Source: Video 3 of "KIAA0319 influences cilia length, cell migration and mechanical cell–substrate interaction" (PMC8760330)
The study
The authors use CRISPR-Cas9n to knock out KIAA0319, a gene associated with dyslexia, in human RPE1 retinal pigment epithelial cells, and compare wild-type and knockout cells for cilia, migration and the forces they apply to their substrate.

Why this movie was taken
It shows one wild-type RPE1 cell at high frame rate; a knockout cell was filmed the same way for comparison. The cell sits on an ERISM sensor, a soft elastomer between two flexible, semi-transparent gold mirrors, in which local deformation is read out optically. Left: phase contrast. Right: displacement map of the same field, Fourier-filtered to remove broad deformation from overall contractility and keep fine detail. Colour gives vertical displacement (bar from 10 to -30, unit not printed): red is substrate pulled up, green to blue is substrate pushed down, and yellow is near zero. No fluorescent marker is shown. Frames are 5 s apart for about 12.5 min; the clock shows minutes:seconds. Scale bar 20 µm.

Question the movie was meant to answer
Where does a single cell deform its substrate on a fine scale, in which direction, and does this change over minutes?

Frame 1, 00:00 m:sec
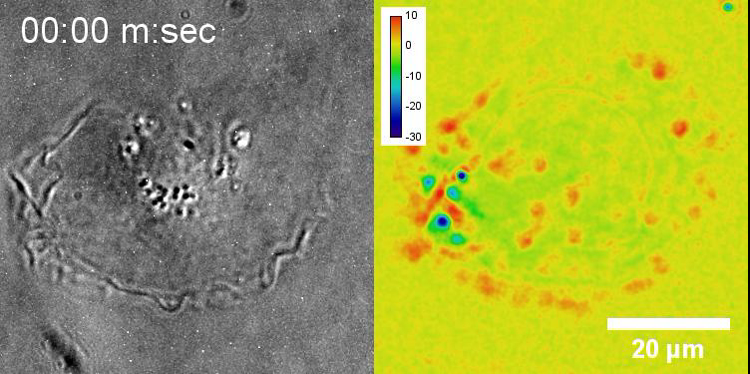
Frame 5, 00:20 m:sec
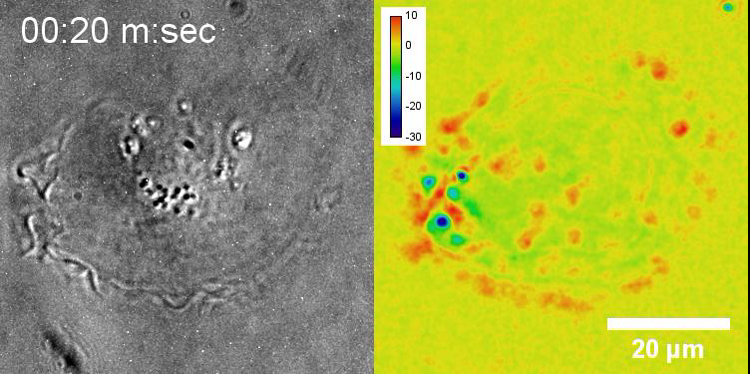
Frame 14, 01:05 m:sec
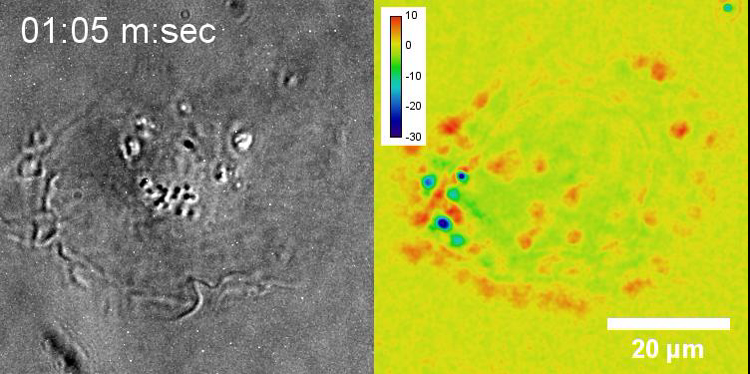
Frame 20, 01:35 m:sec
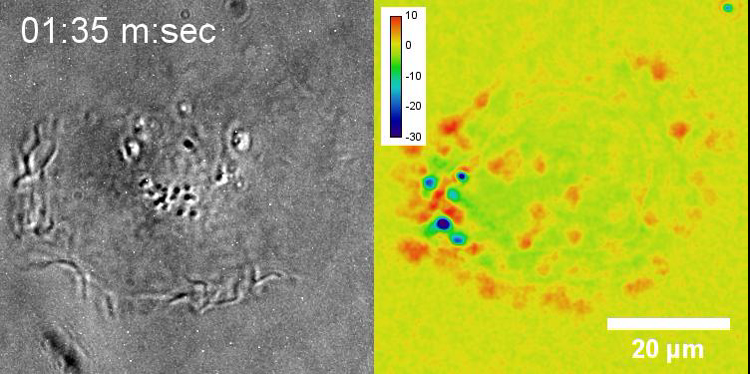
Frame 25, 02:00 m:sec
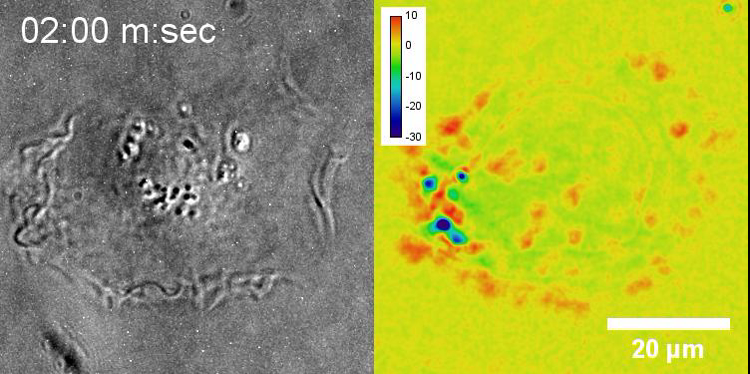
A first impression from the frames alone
Pushes and pulls form a fixed mosaic whose sites are refilled after losing depth. Frames: about five downward sites 2-3 µm wide alternate with upward patches. Depths vary by half or more, but the same locations recur across 12 min (deepest site about 03:30, 08:25 and 12:05; upper-corner about 06:00 and 12:00). Inference: a durable scaffold carries fluctuating load. A regular alternation of sign suggests local force balance (push core with pulling surround, or tilting adhesions). Caution: Fourier filtering itself creates opposite-sign rims around a strong feature.

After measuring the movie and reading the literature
Cell's pushing spots were already plotted by authors
In one filmed human retinal cell, three micrometre-sized pushing spots held their place for 12 minutes while pushing harder and softer, and the paper already plots the force of these spots and links them to podosome-like actin dots; in other cells of the paper most such spots had moved or gone by then.

The claim of a durable scaffold with balanced forces cannot be tested here: no label was followed live, and this cell has no unfiltered movie. What can be tested is where the pushes are and how they change.

In this wild-type cell, three of six downward spots (B, C, D) are present in all 150 frames, each about 2 um wide, and wander by only 0.1-0.2 um. Their depth changes by half or more, well above the flicker of a spot off the cell. The deepest weakens near 3, 7 and 11 min and deepens again in place, but never disappears, so 'refilled' overstates it. Two further spots (E, F) come and go. The sixth, A, is narrow, motionless and drifts with the off-cell spot (r = 0.87); it is probably a sensor flaw.

The steadiness does not generalise well. A blind test finds 52% of pushes within 0.7 um of a push 12 min later in this cell, but only 17-31% in four other cells of Movies S5 and S6 (chance 0-2%), and 0-17% after 24 min. Slower sampling and coarser pixels account for some of this. So sites recur far above chance, but a fixed mosaic describes three sites in one cell.

The upward patches are partly relative. A soft high-pass filter gives an isolated push a rim of 6-13%, and the mean rim around the deepest site is about 8%. Discrete patches beside it reach at least 38% of its mean depth and hardly change with it, although clipped colours weaken that point and a hard filter could give rims up to 39%. In raw maps of two other wild-type cells, 99% and 51% of such patches lie below the undisturbed surface. Alternating sign therefore does not show force balance.

The best explanation is the authors': podosome-like actin protrusions ringed by vinculin sites, seen by staining after fixation. The Movie S4 knockout cell lacks the cluster, but two of three Movie S6 knockout cells show recurring pushes, so it is not exclusive to wild type.

The core finding is in the source. Fig. 5B plots force at four actin dots over 12 min; my traces of B, C, D and E match its curves one to one, r = 0.93-0.99, with mismatches at 0.57 or below. The text states 2 um pushes, oscillating force and surrounding pulling sites. Stationary podosomes and fluctuating cores are known in dendritic cells. What is left, a retention time in these cells, is minor. Low interest.

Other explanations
1. Filter rims make all red patches (about 15%). FOR: simulated soft filtering of an isolated push gives rims of 6-13% of core depth; D's azimuthal mean rim is about 8% and the off-cell spot's about 11%. Patches near E rise as it deepens (r -0.55 to -0.79, slopes -0.09 to -0.23). A hard filter gives rims of 6-39%. AGAINST: patches beside D reach at least 8.6 (about 38% of its mean depth), are discrete, and hardly change with D (slopes -0.01, -0.04), though clipping at the top of the bar flattens those slopes, so this evidence is weaker than it looks. Authors' vinculin overlap is the better evidence.
2. Tilting or torqued focal adhesions (about 10% for the main pushes). FOR: the paper gives this for KO push-pull pairs. AGAINST: WT pushes sit on actin dots, and fluctuate far more than focal adhesions in Fig. 5C.
3. Sensor defect: likely for A (about 85%), unlikely for B, D, E, which change depth and match Fig. 5B while A does not (best r 0.48).
4. New structure each time at the same spot versus one durable core: cannot tell without a live actin label. D never loses its dent, which favours one core.
5. Load traded between sites: not supported; smoothed step correlations among B to E are -0.04 to 0.03. Raw depth correlations among them run from -0.08 to 0.39.

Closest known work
PMC8760330 (source, opened): same cell, same sites, same force curves; differs only in not quantifying positions. Others, opened by keyword: PMC5062568, podosomes in moving dendritic-cell clusters do not themselves move, formation at front and dissolution at rear; nearest for stationary sites, different cell type. PMC10202956, dendritic-cell podosomes oscillate over minutes and neighbours within about 3 um correlate; here no step correlation among four sites. PMC8196160, macrophage podosome forces fluctuate on Fourier-filtered microcavity maps; seconds rather than minutes. PMC9189428, monocytes: stable peripheral traction, transient central spots, broad dent. Left as new: only a measured retention time in RPE1 cells. Labernadie 2014 was seen only as a citation.

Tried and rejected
Recovering the filter from S5's raw and filtered panels failed (best correlation 0.62, raw colour scale too coarse). Load exchange between sites: not found. Regular period: not established, autocorrelation secondary peaks 0.22-0.27 at different times for B, C, D. Timing of pulls against pushes: not read, red clips. A durable mosaic as a general feature: not supported by retention in other cells. WT-specific position stability: not tested cleanly; whole-map correlation at 12.4 min is 0.79 in the WT and 0.58 in the S4 KO cell, one cell each.

